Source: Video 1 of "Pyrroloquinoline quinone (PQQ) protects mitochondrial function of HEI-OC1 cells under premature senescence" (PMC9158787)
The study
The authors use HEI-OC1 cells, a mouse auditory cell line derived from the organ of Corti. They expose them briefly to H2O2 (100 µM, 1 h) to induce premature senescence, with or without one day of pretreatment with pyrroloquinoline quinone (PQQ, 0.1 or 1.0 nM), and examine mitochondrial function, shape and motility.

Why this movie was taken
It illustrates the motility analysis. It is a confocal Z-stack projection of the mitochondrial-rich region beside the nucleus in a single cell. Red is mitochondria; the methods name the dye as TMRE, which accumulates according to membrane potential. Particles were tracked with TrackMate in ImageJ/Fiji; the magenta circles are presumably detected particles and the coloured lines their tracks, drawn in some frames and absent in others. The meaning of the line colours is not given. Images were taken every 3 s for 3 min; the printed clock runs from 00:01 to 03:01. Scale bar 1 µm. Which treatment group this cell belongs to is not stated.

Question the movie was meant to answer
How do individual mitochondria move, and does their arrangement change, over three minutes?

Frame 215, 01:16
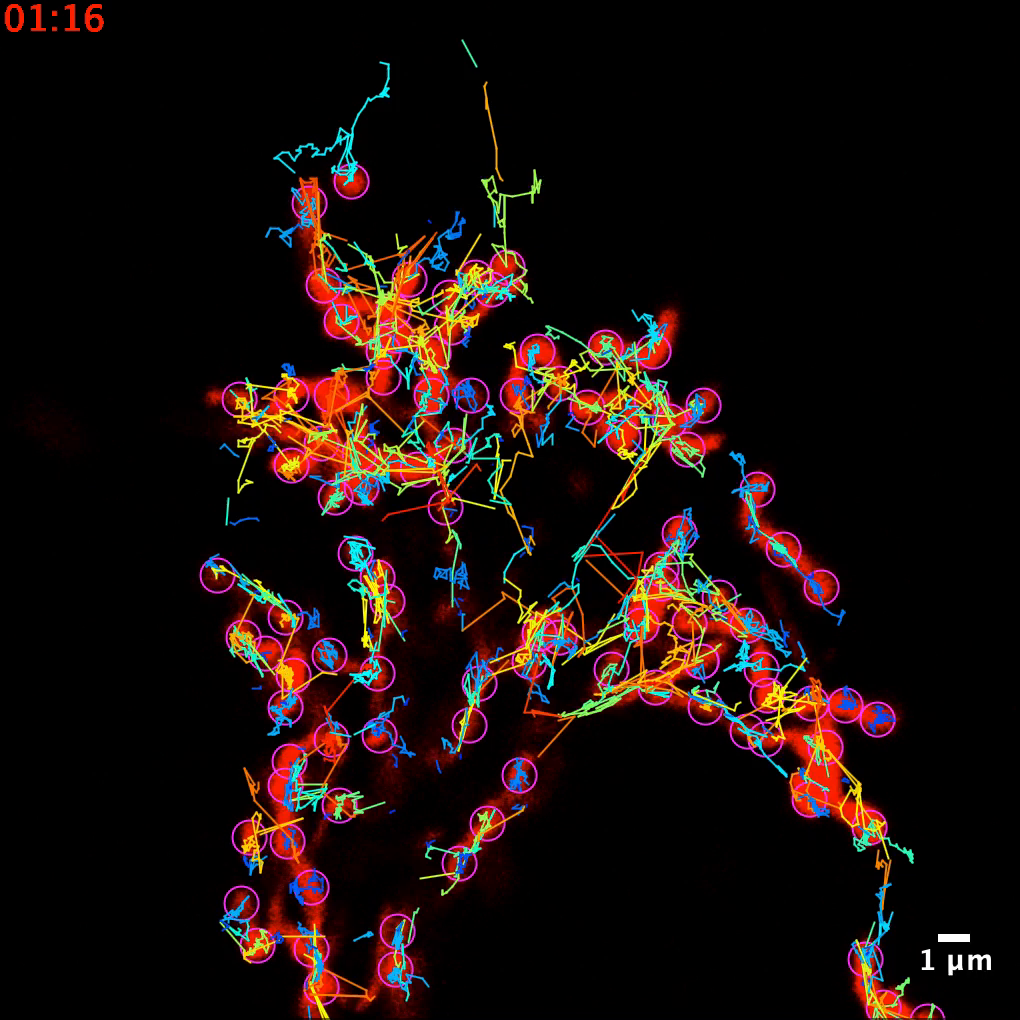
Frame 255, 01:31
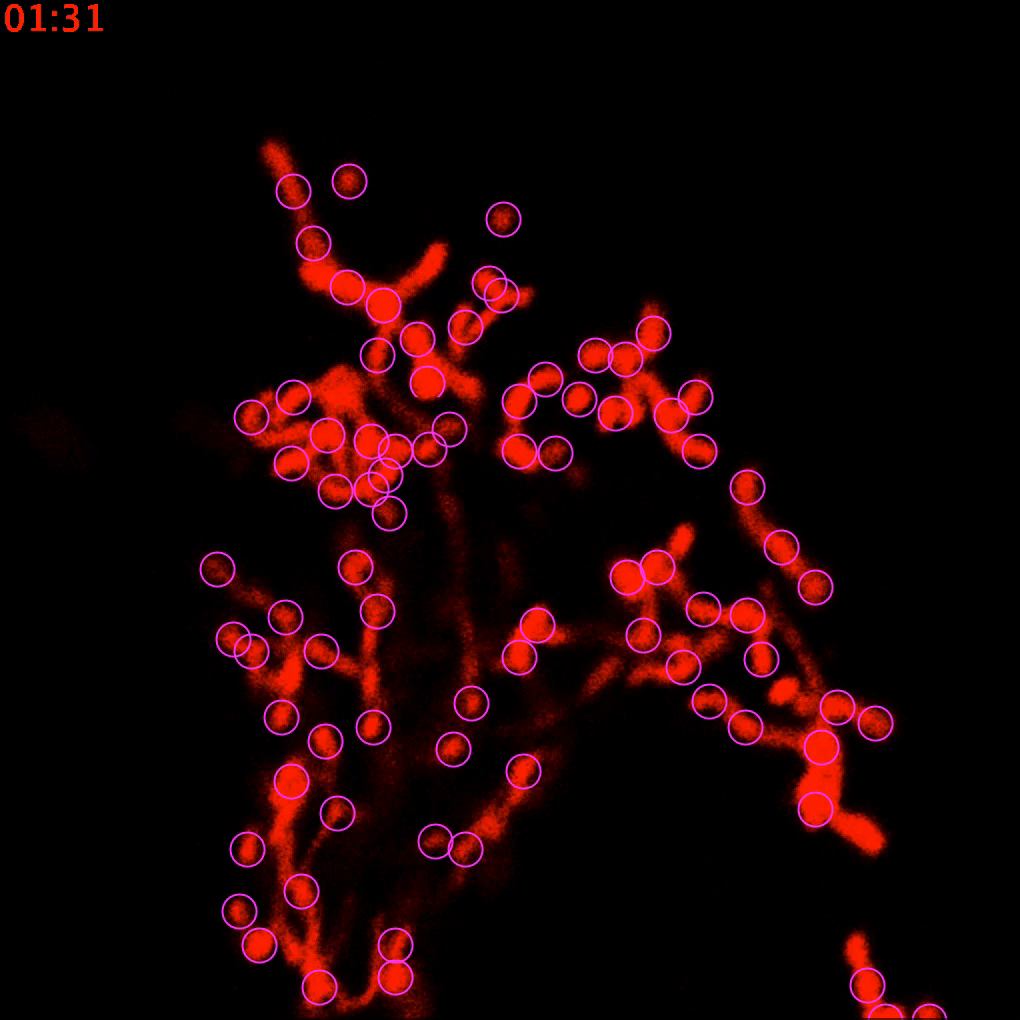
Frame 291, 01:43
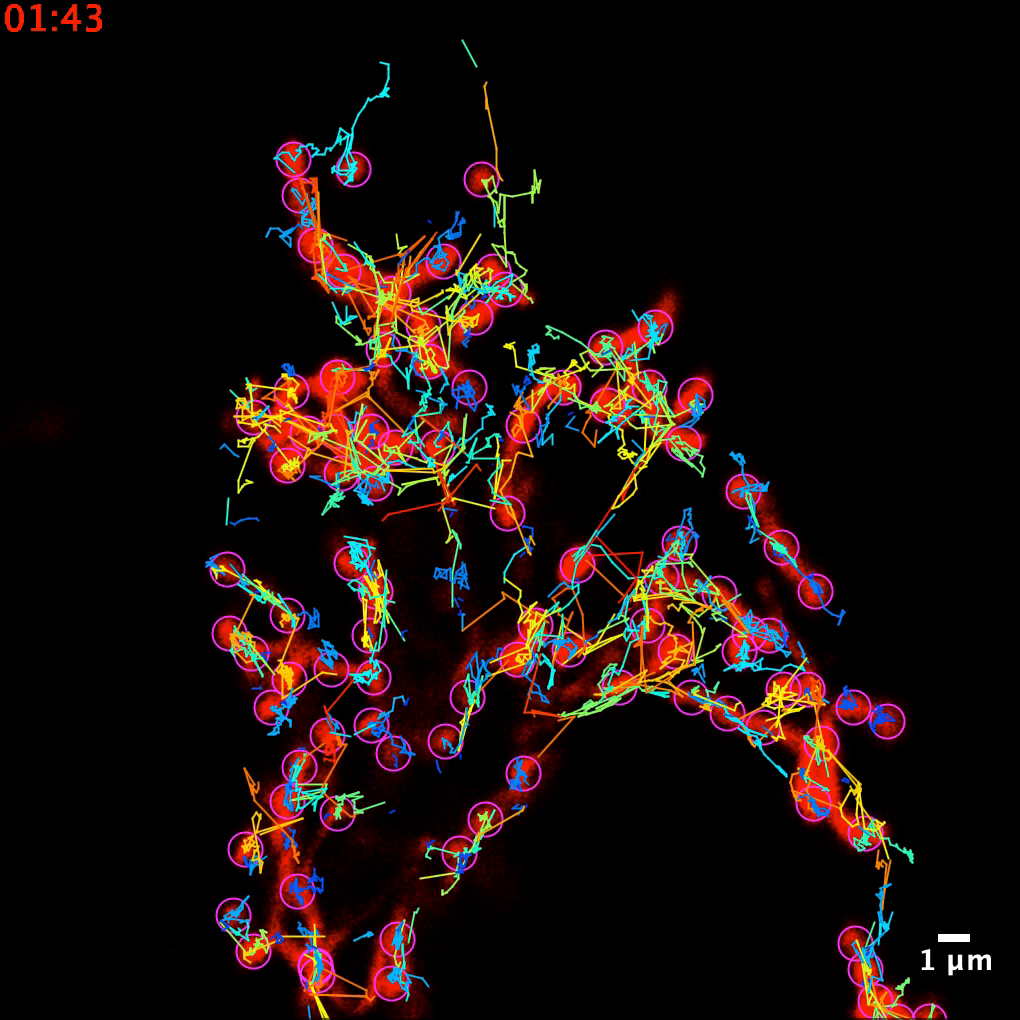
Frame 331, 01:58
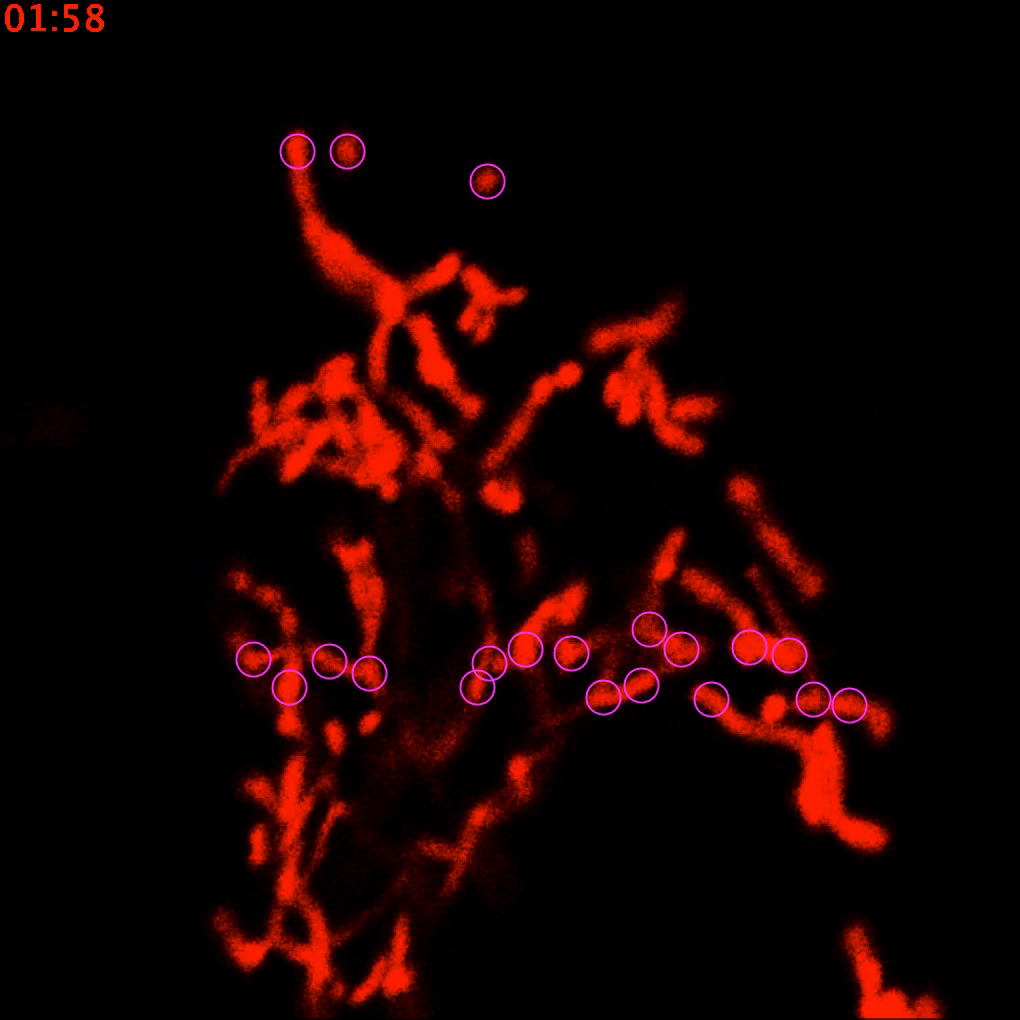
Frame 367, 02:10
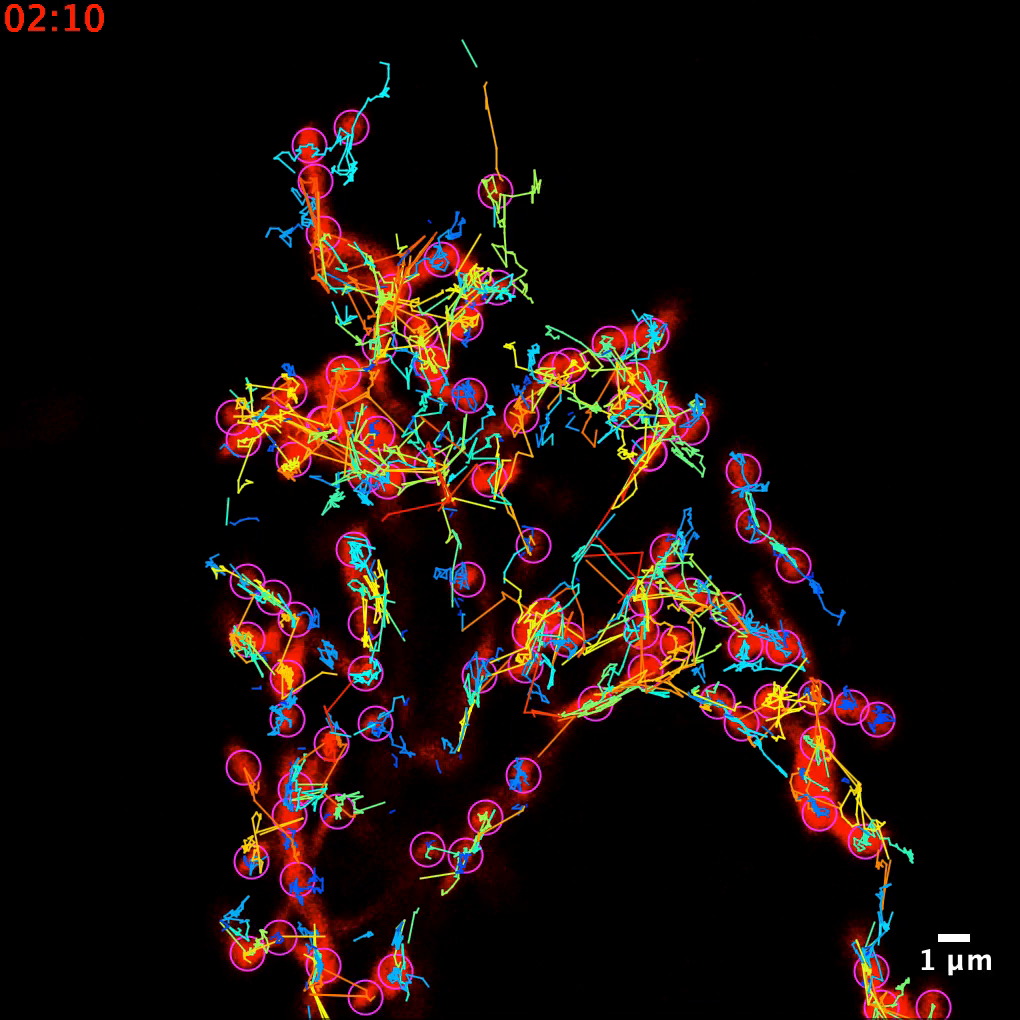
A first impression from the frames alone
A piece leaves one mitochondrion, reverses direction and becomes continuous with another within about 25 s. Seen in frames: the piece is nearly parted at 01:34, has a fully dark gap behind it at 01:37, moves out, pauses, turns inward, and forms one smooth rod with a different mitochondrion by 01:58; the pair later folds together. Known: sequential fission and fusion occurs in mammalian cells. Inference: this would transfer matrix content between neighbours, and the reversal suggests opposing pulls. Fusion is not proven in a projection.

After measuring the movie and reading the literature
Mitochondrial piece leaves one neighbour, joins another
In one event in one cell, a compact bright mitochondrion pulls away from one tube and about 25 seconds later lies end to end with another, but the flattened movie cannot show whether it was cut from the first or fused to the second.

This is one event in one cell, with no second movie and no z or matrix data. The tests needed for fission, fusion or content transfer could not be run.

What is seen: a mitochondrion of about 0.75-1.0 um2 leaves the inner side of the arm, crosses a dark space and lines up with another. The dimmest point on the path to the first falls from 237 at 1:31 to 77 at 1:34 and 10 at 1:37; to the second it rises from 1 at 1:40 to 113 at 1:52 and 219 at 1:58. The gap is in successive frames, some free of overlay, and drift is at most 0.12 um.

"Reverses" is too strong. The piece moves up and left at 0.22-0.25 um/s, slows, then moves down and left at 0.21-0.26 um/s. The heading swings about 128 degrees but it keeps going left until 1:46. Opposing pulls are untested.

Was it cut from the first? A bright bulk sits on the arm in 8 of 8 frames measured from 0:37 to 1:28. Very bright pixels there drop from 1412 at 1:28 to 129 at 1:40, yet a dimmer Y-shaped tube remains. I infer that a separate mitochondrion lay across the tube and moved off. Against me, the two are indistinguishable at 1:31 and a narrow bridge exists at 1:34.

Did it fuse? The rod at 1:58 is smooth, as fusion would look, but the display is near saturation. A body of similar size lies apart at 2:34-2:40 at one threshold but is still linked at 2:34 and 2:40 at a lower one; its identity is not tracked.

As a control I counted apparent joins and separations of isolated bodies: 83 and 76 in 488 steps, mostly overlap and flicker (inference). This weakens any single visual join. It does not make the transfer itself routine: of 24 bodies that left, stayed free and rejoined, only this one moved 1 um or more (1 of 21 and 3 of 28 at other thresholds).

The paper does not describe the event. PMC3359327 already documents fission followed within seconds by fusion with another mitochondrion, in 3D, as the commonest paired pattern. What is left here is one finely timed, curved path in another cell line, with the membrane events unproven.

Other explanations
1. True fission then fusion with a new partner ("run and kiss"), about 33%. For: a narrowing link, a clear gap, end-to-end alignment (238-254 along most of the rod at 1:58), continuity at 1:58-2:07. Known to be common in HeLa and MEF cells. Against: tube left in place, no z, no matrix marker, near-saturated display that could hide a dip, possible later separation.

2. Only one step real (fission then overlap, or a separate body leaving and then fusing), about 20%. Nothing here separates these.

3. Pure artefact of overlay, frame blending or drift, about 2%. Against: the gap is in successive frames including overlay-free crops; drift is at most 4 px.

4. Chance crossing for the joining step is included in the favoured reading. 83 apparent joins and 76 apparent separations in 488 isolated-body steps (about 17% per step) must be mostly overlap or threshold flicker (inference). Against this null: most of those bodies rejoin where they left (median 0.26 um at threshold 100), whereas this one moved 1.52 um. The null therefore explains joining in general better than this relocation.

5. Opposing motor pulls: a turn is seen; its cause is untested. Changing track, or being carried by a neighbour, would look the same.

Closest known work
Nearest: PMC3359327 (passages read). HeLa and MEF time-lapse with 3D reconstruction, compared with photoactivated GFP. It names fission-then-fusion "run and kiss", shows one with fission at 45 s and re-fusion, with another mitochondrion, at 60 s, and gives it the highest frequency of the paired patterns (0.41 in HeLa). Same: departure and union within tens of seconds. Left over here: 3 s timing, the curved path, and HEI-OC1 cells, for one event, without the 3D proof that paper has.

PMC9626967 (passages read): review; transient "kiss-and-run" fusions exchange matrix and are nearly half of all fusions, citing Liu 2009. That original (PMC2771091) and PMC2234339 could not be opened.

PMC5445612 (passages read): same cell line and stress, TMRE morphology; no single-event tracking in the passages read.

PMC3986258 and PMC10184899 (abstract openings only): shape predicts fission/fusion; 4D network tracking, the kind of data needed here.

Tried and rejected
Overlay, frame blending and clock errors and drift do not explain the gap.

Brightness equalisation after joining: not usable, both bodies are near display saturation (240-255).

Area conservation: 783+1955 px at 1:52 against 2281 at 1:55 and 2465 at 1:58, a 10-17% loss. It could be overlap or masking error and decides nothing.

Two saddle scripts failed on a region error and were redone.

The join/leave counter finds this event's departure (1:31 to 1:34) and arrival (1:49 to 1:52), so it detects a case that can be seen. It is threshold dependent: 21, 24 and 28 leave-free-rejoin tracks at thresholds 60, 100 and 140.

My first view that this is simply one of many such transfers was narrowed: only 1 of 24 moves 1 um or more. The counter misses bodies that merge or cross midway, so this is not a true event rate.

